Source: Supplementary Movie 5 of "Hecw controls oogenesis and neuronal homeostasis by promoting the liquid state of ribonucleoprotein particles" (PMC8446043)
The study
The authors study Hecw, a Drosophila ubiquitin ligase, and ask what it does in ovaries and neurons, including whether it affects ribonucleoprotein (RNP) granules.

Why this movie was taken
It is one of two wild-type examples (Movies 4 and 5) of fluorescence loss in photobleaching (FLIP); Movies 6 and 7 show the Hecw knockout. A living egg chamber, dissected from the ovary of a female carrying Me31B::GFP, is filmed by spinning-disk confocal. Me31B::GFP marks RNP granules and is also present in the cytoplasm; the GFP signal is displayed in red. Single panel. After five pre-bleach images, a 4 × 4 µm square is bleached with a 488 nm laser every 5 s, 100 times in all; images were taken every 2.5 s for about 8 min. No clock, scale bar or mark for the bleached square is visible in the frames supplied. The methods give females as 3 days old for other live imaging; age and egg chamber stage are not stated for this movie.

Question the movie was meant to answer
How does Me31B::GFP fluorescence behave over time in the bleached square, in granules outside it and in the surrounding cytoplasm?

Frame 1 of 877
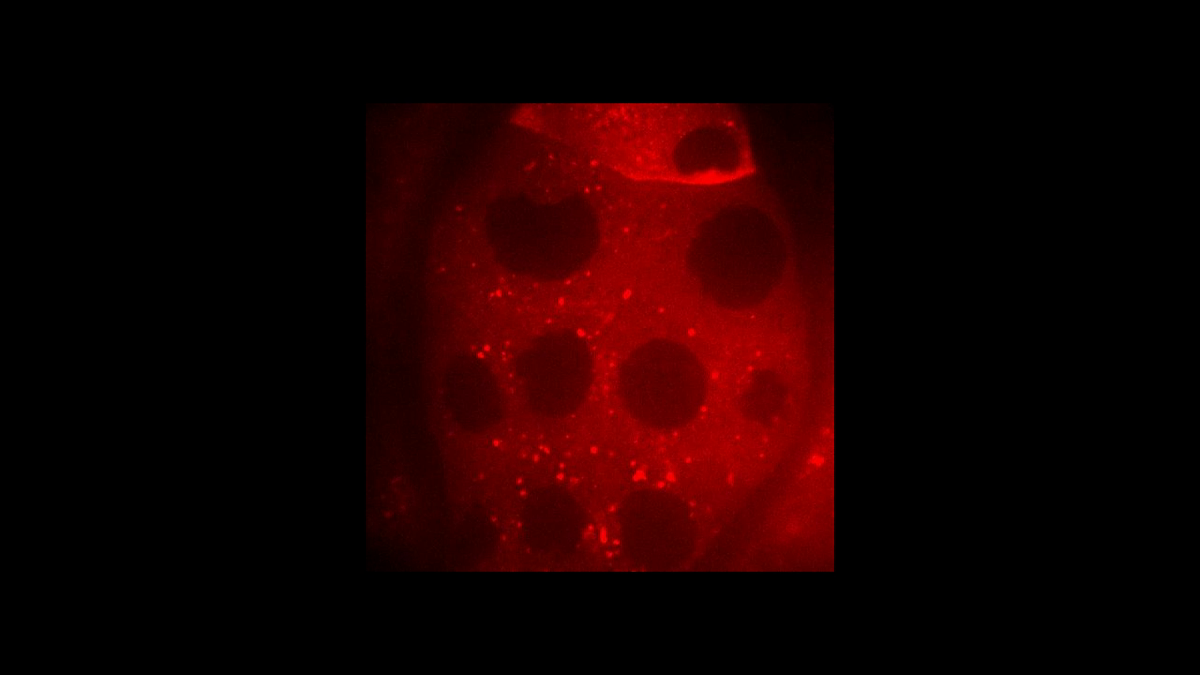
This is the germline of a fly egg chamber: nurse cells make RNA and protein and supply them to the oocyte through ring canals, the cytoplasmic bridges between sister cells. Me31B, a DEAD-box RNA helicase of the DDX6 family, helps keep maternal mRNAs translationally silent, notably during transport, and gathers with them in RNP granules.

Here Me31B::GFP occupies two pools in the nurse cells: a diffuse cytoplasmic one and bright granules, many beside or between the large nuclei, which largely exclude it. The brighter cell across a sharp boundary is probably the oocyte, enriched in Me31B especially along the edge facing the nurse cells, with its nucleus near one corner; that arrangement would suit mid-oogenesis. The dim surrounding layer fits the follicular epithelium, and part of another egg chamber probably lies alongside.

Repeated bleaching will test whether these pools communicate. Mobile Me31B entering the square will be darkened, draining the connected cytoplasm. Granules outside should then fade if they trade molecules with it, or stay bright if they hold Me31B tightly. No bleached patch is visible, consistent with the pre-bleach state. One image shows where Me31B resides, but not yet whether its granules are fluid or static.

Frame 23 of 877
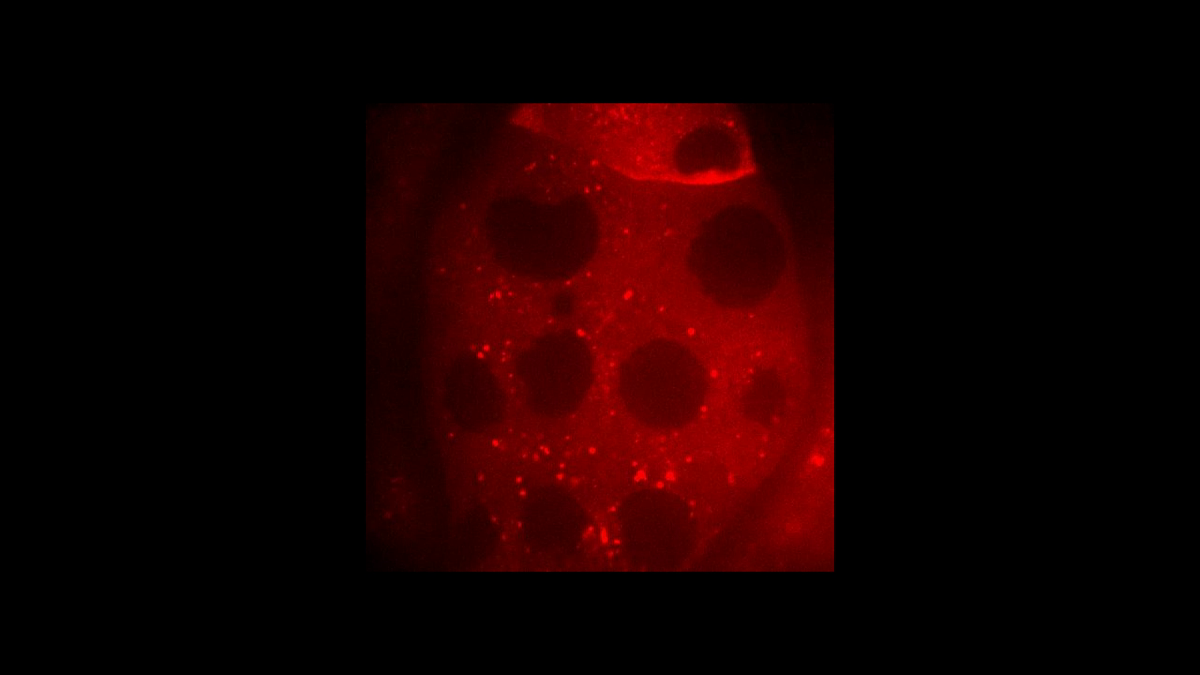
The first bleach has now hit the nurse-cell cytoplasm, cutting Me31B::GFP to roughly 40% of its earlier level in a small patch between two nuclei and extinguishing a bright granule there. Through the preceding images the granule and its surroundings held steady, so the abrupt change fits photobleaching: the granule is probably still there but no longer fluorescent, rather than dissolved.

The loss is not confined to the square. Cytoplasm just outside it is already about a quarter dimmer, and the deficit shrinks to about a tenth a couple of patch-widths away. Such a halo is what mobile Me31B would give if bleached and bright molecules had already begun to mix within a second or two; stray bleaching light at the edges of the beam could add to it. The patch is still clearly dark, so mixing is far from complete, as expected if much diffuse Me31B moves as part of mRNPs, more slowly than free GFP.

Neighbouring granules outside the patch remain bright. Some small ones beside the nearest nucleus have shifted slightly, suggesting passive drift or slow transport in the cytoplasm. Exchange between granules and cytoplasm is still untested.

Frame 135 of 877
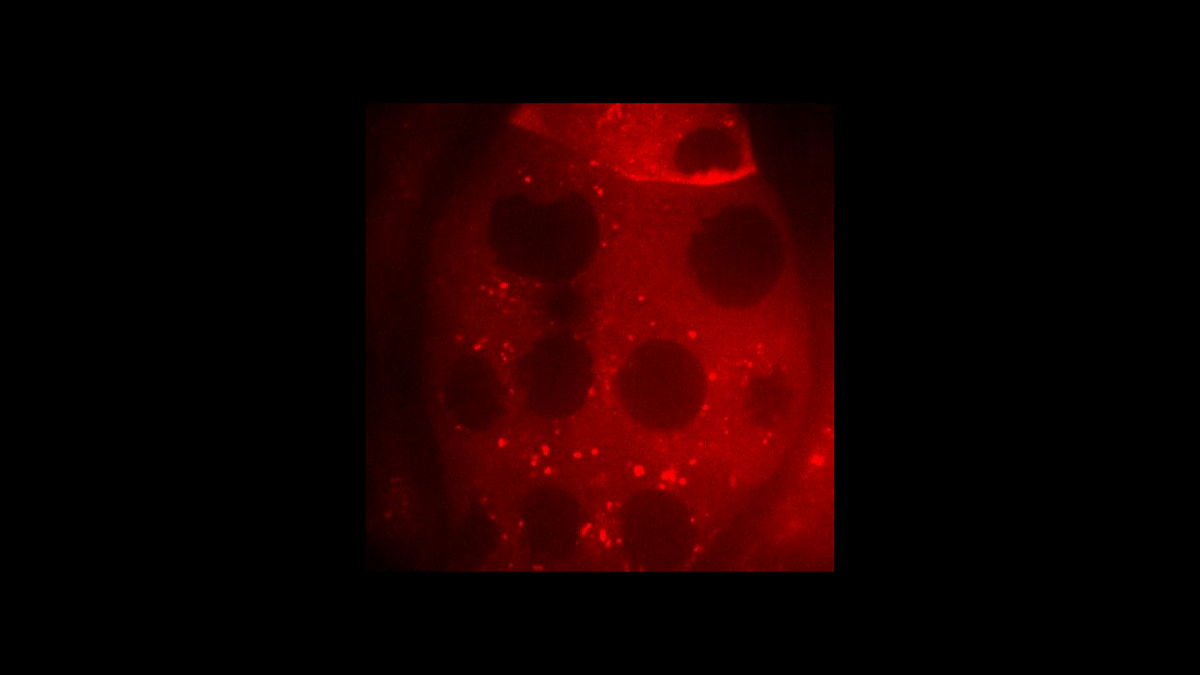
The nurse-cell cytoplasm around the bleached patch is now losing Me31B::GFP. About a minute of pulses has turned a small, well-defined dark spot into a broader, soft-edged depression, with diffuse signal in the surrounding cell down by nearly 30%. The square itself gives the clearest sign that diffuse Me31B is mobile: it dims at each pulse and regains a little in the image 2.5 s later, as bright molecules enter, only to be bleached in turn. Because each refill is small, the square keeps sinking, to roughly a fifth of its starting level. Diffusion has not evened out the loss, since distant nurse-cell cytoplasm and the oocyte remain much brighter. Slow-moving mRNPs, or membranes between sister cells, could limit the spread.

Several granules beside the patch stay bright while the cytoplasm around them darkens, an early hint that they exchange Me31B more slowly than it diffuses. One granule on the nearest nucleus faded over several images, however, so exchange there is possible, as is drift out of focus. Other granules shift, appear or vanish far from the patch, probably moving through the optical section, so single disappearances cannot yet measure exchange.

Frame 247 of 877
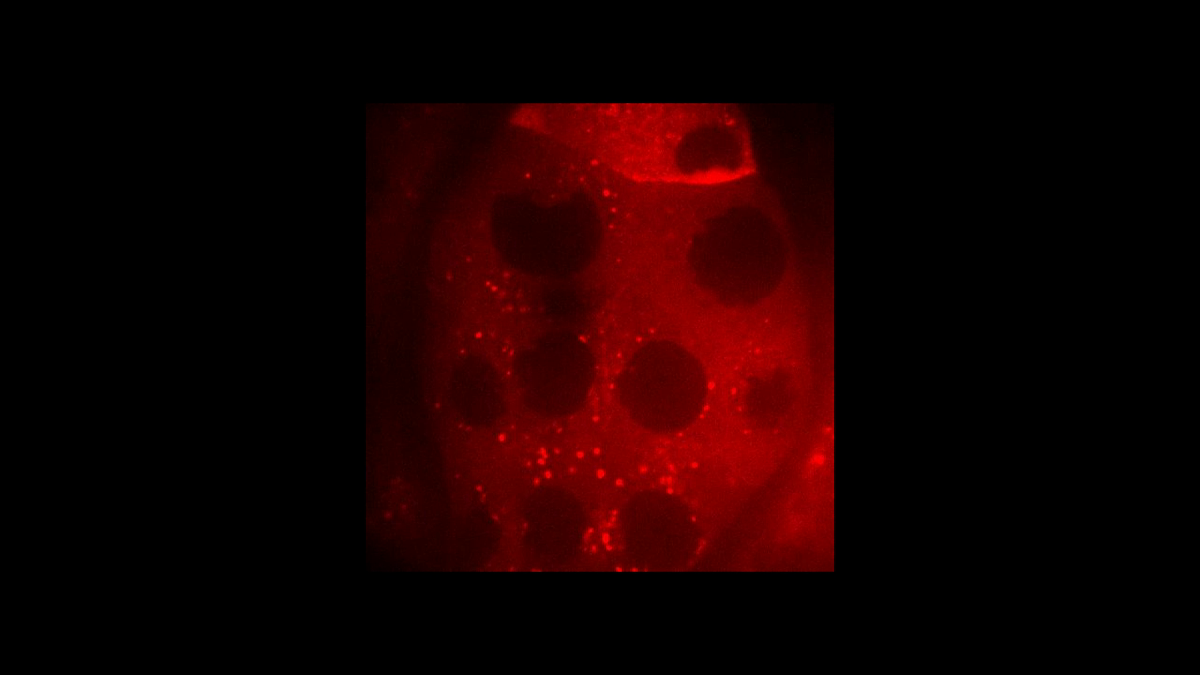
The bleached nurse-cell region keeps losing diffuse Me31B::GFP, but the loss is now growing slowly: over roughly another minute the dark zone deepens and widens modestly, while the cytoplasm farther away and the oocyte stay much brighter. The signal steps up rather abruptly on the side facing the brighter cytoplasm, a shape that probably marks a border between sister nurse cells. Such a membrane would confine bleached molecules, leaving ring canals as the main route out.

Granules around the depleted zone still stand out against the darker cytoplasm, so retention of Me31B remains the better reading, though exchange slower than minutes is not excluded. A granule at the edge of the nucleus bordering the patch even brightened, then persisted. Uptake from a draining pool is an unlikely cause; movement into focus is likelier, which makes single fading granules equally weak evidence for exchange. Elsewhere granules regroup, and those crowded between two nuclei thin out again, consistent with drift or transport through the optical section.

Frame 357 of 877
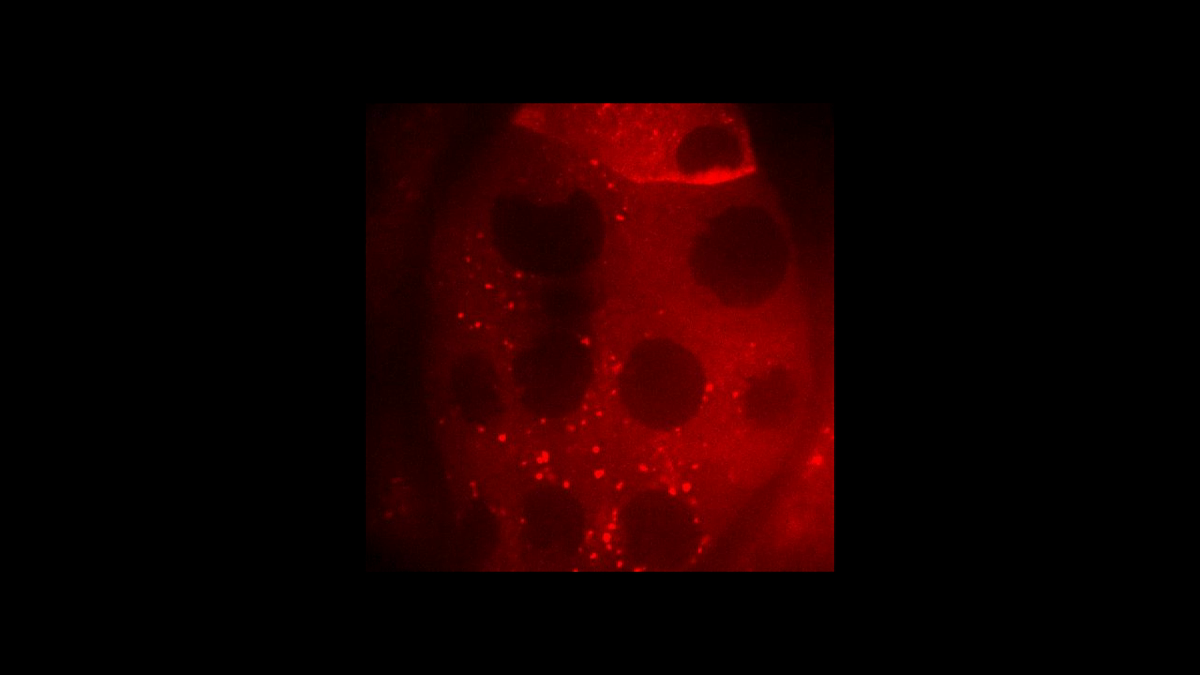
Mobile Me31B keeps draining from the nurse-cell cytoplasm around the bleached patch, more slowly than at first. Over about another minute the depression deepens a little, but the step toward the brighter cytoplasm stays in nearly the same place. Free diffusion should have blurred it by now, so this strengthens the case for a membrane between sister cells.

The granule at the nuclear edge beside the patch stays in view and bright throughout, but it sits on the step itself. If it belongs to the depleted cell, its Me31B exchanges little over a minute; if it lies just across the border, in brighter cytoplasm, it tests nothing. Faint granules closer to the patch fade, but drift into the square could explain that.

Farther away, granules gather between two nuclei and partly disperse. Some touching granules stay lobed rather than rounding into one, and another apparent pair separates, so rapid liquid-like fusion is not evident, although overlap in depth could mimic contact.

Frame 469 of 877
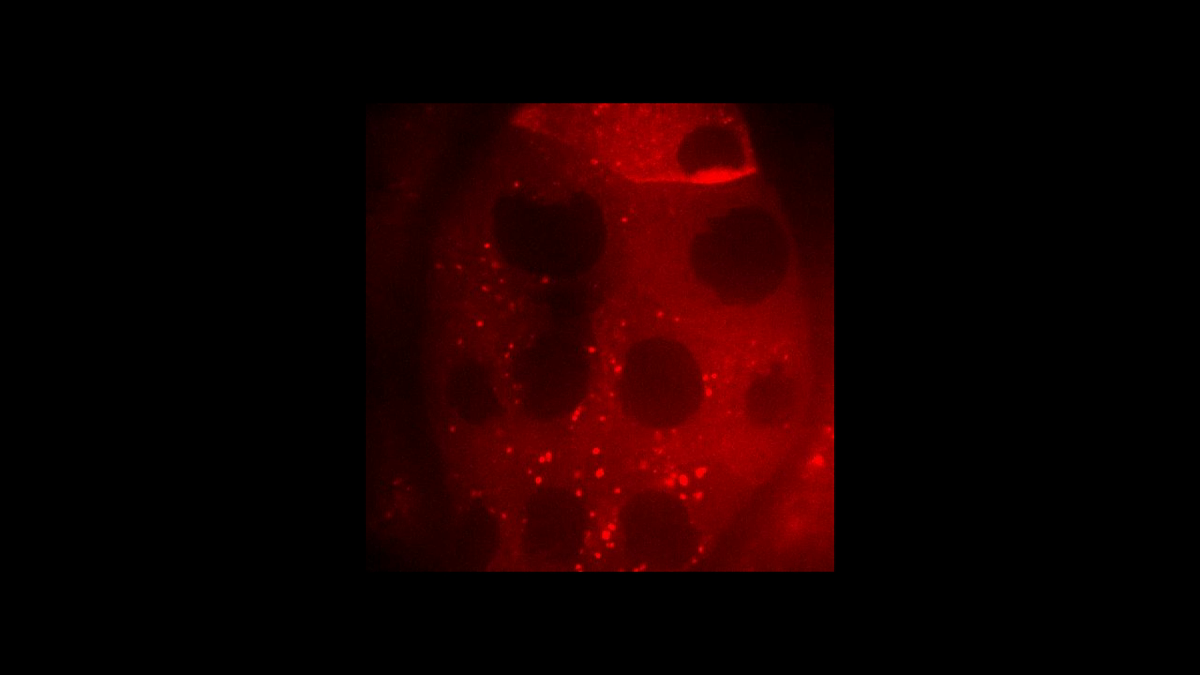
The nurse cell under the bleach goes on losing diffuse Me31B, but only gradually; over roughly another minute its cytoplasm darkens a little more, while the sharp step to the brighter neighbour holds, as expected if a membrane separates them.

A granule now offers a more direct test of retention. It creeps steadily along the edge of the nucleus on the oocyte side of the patch, into strongly depleted cytoplasm, and is still fluorescent there, though dimmer at the end. It probably holds much of its Me31B for at least a minute, although slower exchange remains possible. The granule at the edge of the opposite nucleus also stays bright, but on the step, where its cytoplasm may not be depleted. The creeping granule's path is nearly straight, about five or six micrometres in a minute if the dark patch is 4 µm wide, which suggests slow streaming or transport rather than random drift. In other work, dynein at the nurse-cell cortex glides microtubules that drag even inert particles along (PMC8896832).

Away from the patch, a spot farther round the opposite nucleus elongates and then resolves into two, and a lobed cluster farther from the oocyte opens into separate granules. Either could be granules overlapping in depth, or adhering without merging; neither shows liquid-like coalescence.

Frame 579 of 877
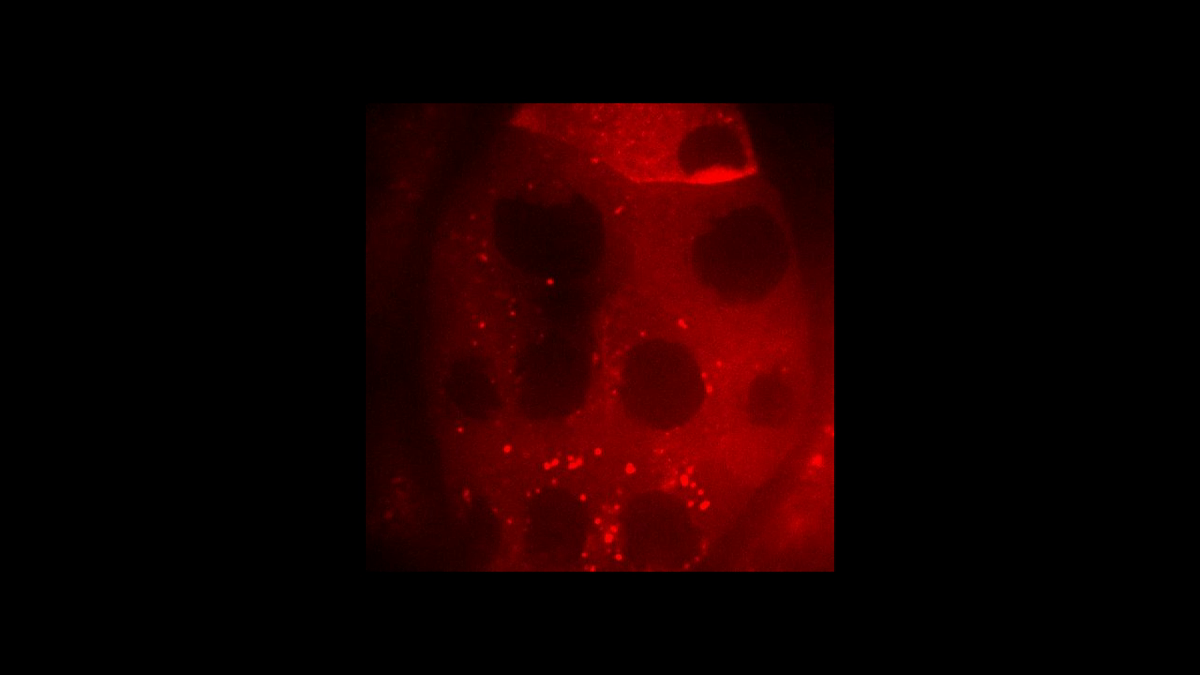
The depleted nurse cell is still slowly losing diffuse Me31B::GFP. Over about another minute a dim strip beside the oocyte-side nucleus becomes clearer, with a curved outer edge against brighter cytoplasm. It probably traces more of the cell's border, consistent with a membrane confining the bleached molecules.

The granule that crept along that nucleus strengthens the case for retention: it remains in the darkened cytoplasm and looks brighter than before, so its earlier dimming was probably a change in focus. It can hardly have gained much fluorescence from so depleted a pool. The granule on the opposite nucleus, however, slides along its edge and fades, and the elongated one farther round that nucleus fades away. Slow loss of Me31B is possible, but so is leaving the optical section.

Between the nurse-cell nuclei farther from the oocyte, granules line up and gather into two lobed clusters. They stay lobed for tens of seconds, suggesting adhesion or crowding without rapid liquid-like fusion, though overlap in depth remains possible.

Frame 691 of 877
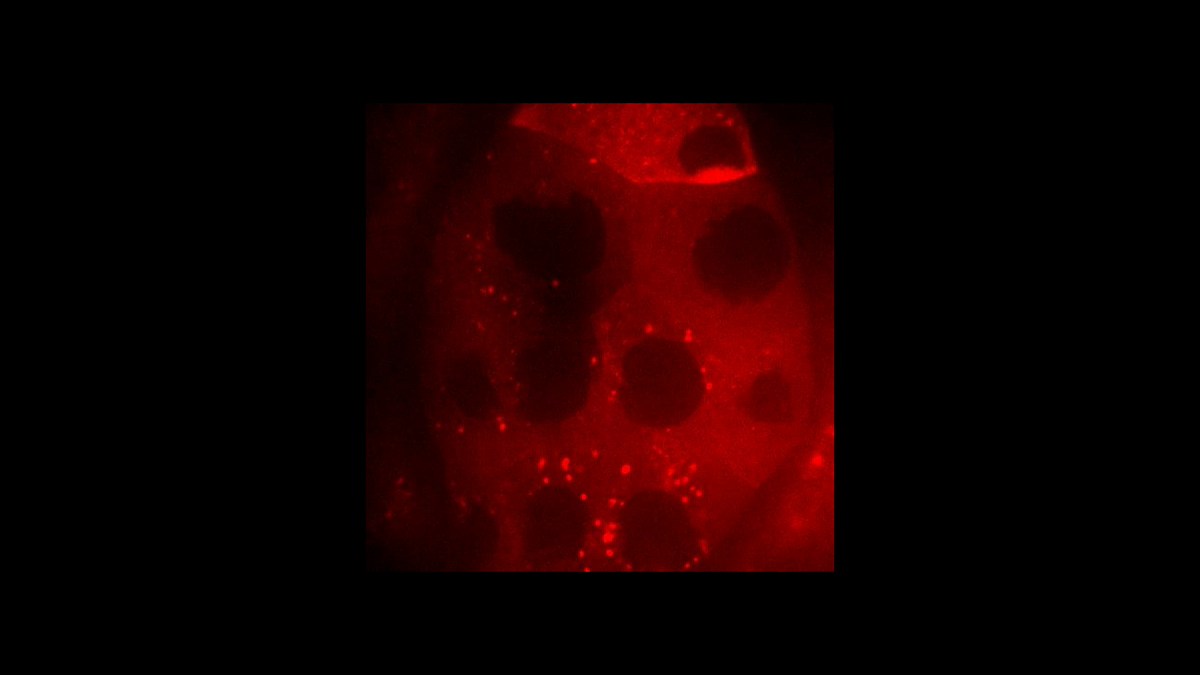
The bleached nurse cell is still slowly draining of diffuse Me31B::GFP, and its border beside the patch shows up more clearly as a curved step against the brighter neighbour. This fits continued confinement by a membrane, with the oocyte still bright.

The evidence for retention is now mixed. The granule at the oocyte-side nucleus is still bright at first, then dims progressively, losing nearly half its excess over the surrounding cytoplasm as it shifts slightly toward the patch. Slow loss of Me31B could cause this, but so could a focus change, as before, or stray bleaching light as it nears the square. On the opposite nucleus, a granule is bright again at the edge where one had faded. If it is the same one, that fading was probably movement out of focus.

Farther from the oocyte, the two lobed clusters nearly join into a chain, then part again into two elongated bodies, with small granules beside them. A crowded group between the next two nuclei also loosens. Their contacts thus look reversible, more like adhesion or overlap in depth than liquid-like fusion.

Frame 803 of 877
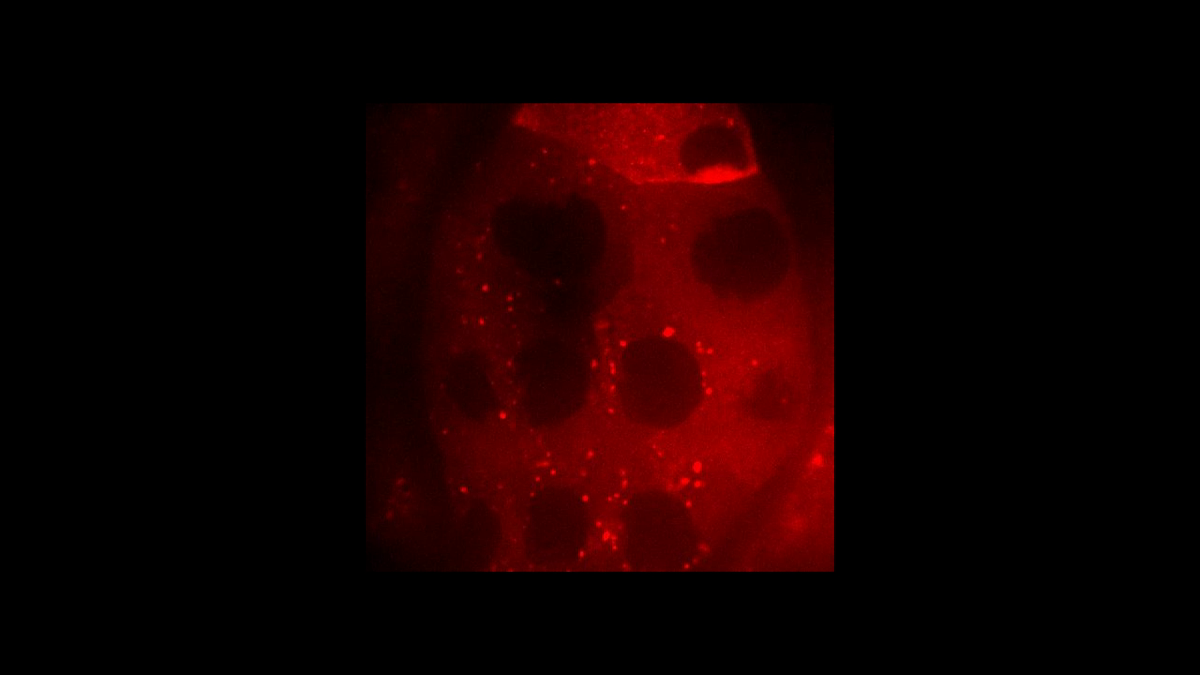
The depleted nurse cell is approaching a plateau: over roughly another minute its diffuse Me31B::GFP falls by less than a tenth of what remained, and the curved step to its brighter neighbour persists, so exchange across that border remains slow.

Retention of Me31B is still unsettled. The granule that had dimmed at the oocyte-side nucleus stays faint but distinct beside the darkest cytoplasm, without regaining its brightness, so it has either lost part of its Me31B, been bleached by stray light or partly left focus. Granules in the dim cytoplasm on the far side of the patch from the step keep their brightness through the minute, which favours slow exchange. The one on the opposite nucleus also stays bright, but on the step.

In the neighbouring cell, a granule on the nucleus brightens, enlarges and becomes lobed as it creeps along the nuclear edge, and several others line up beside that nucleus. The lobes suggest granules meeting without rapidly rounding up. Farther from the oocyte, a large round granule persists for most of the interval; a smaller one then appears against it, and within about ten seconds the pair stretches into two dimmer spots. Splitting and partial movement out of focus are both possible.

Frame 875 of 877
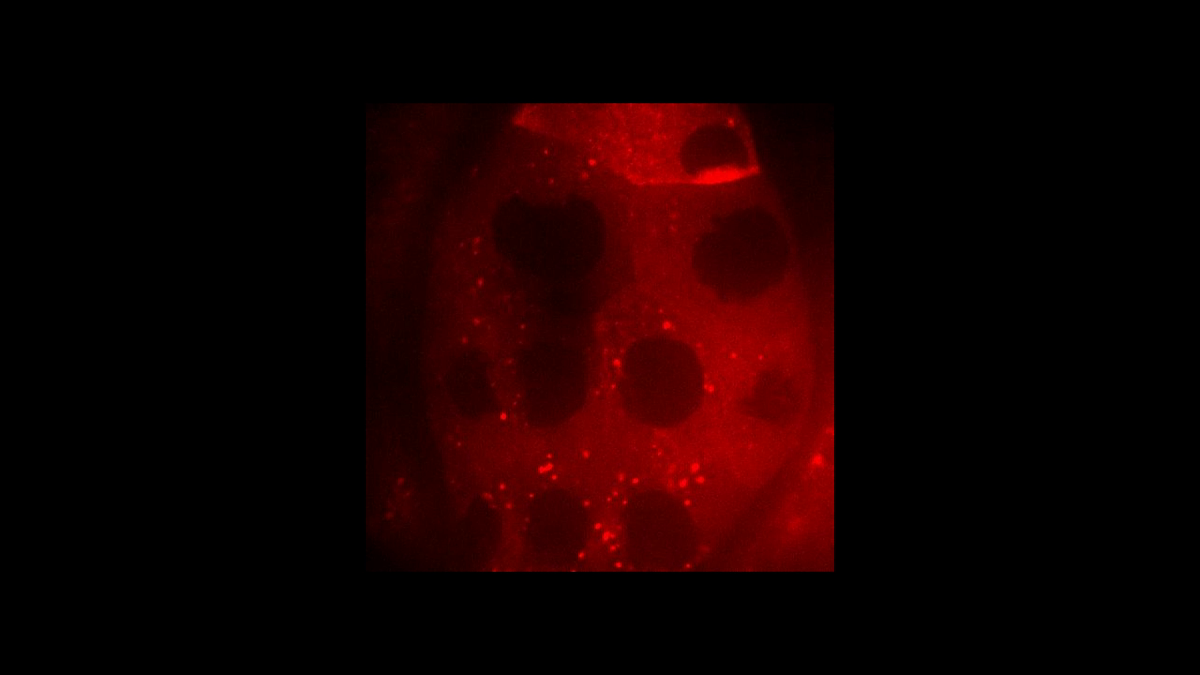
The bleached nurse cell is now close to a balance, with little further loss of diffuse Me31B::GFP over roughly 40 seconds. The square still regains a little after each pulse, so mobile Me31B keeps entering it. Entry from above and below the optical plane, and perhaps through ring canals, probably offsets much of each pulse's loss; new synthesis can add little this fast, since fluorescent proteins take minutes to mature, at least in yeast (PMC8938947). The curved step to the brighter neighbour holds.

Two granules that had been followed disappear early in this interval. The one beside the oocyte-side nucleus, already faint, fades from view through bleaching, gradual loss of Me31B or a focus change. The bright one on the opposite nucleus vanishes within a few images, which fits movement out of focus better than exchange. Small granules in the depleted cytoplasm also fade, while a bright granule between two nuclei farther from the patch barely moves or dims.

Beyond that, two granule fragments beside another nucleus gather into an elongated, bright body that does not round up over the remaining images. In the neighbouring cell, the lobed granule loses its side lobe and becomes smaller, which fits separation or movement out of focus better than fusion.

Overall, diffuse Me31B is mobile within a cell, while a few granules followed individually lose it more slowly; how much they exchange needs granule tracking in depth.

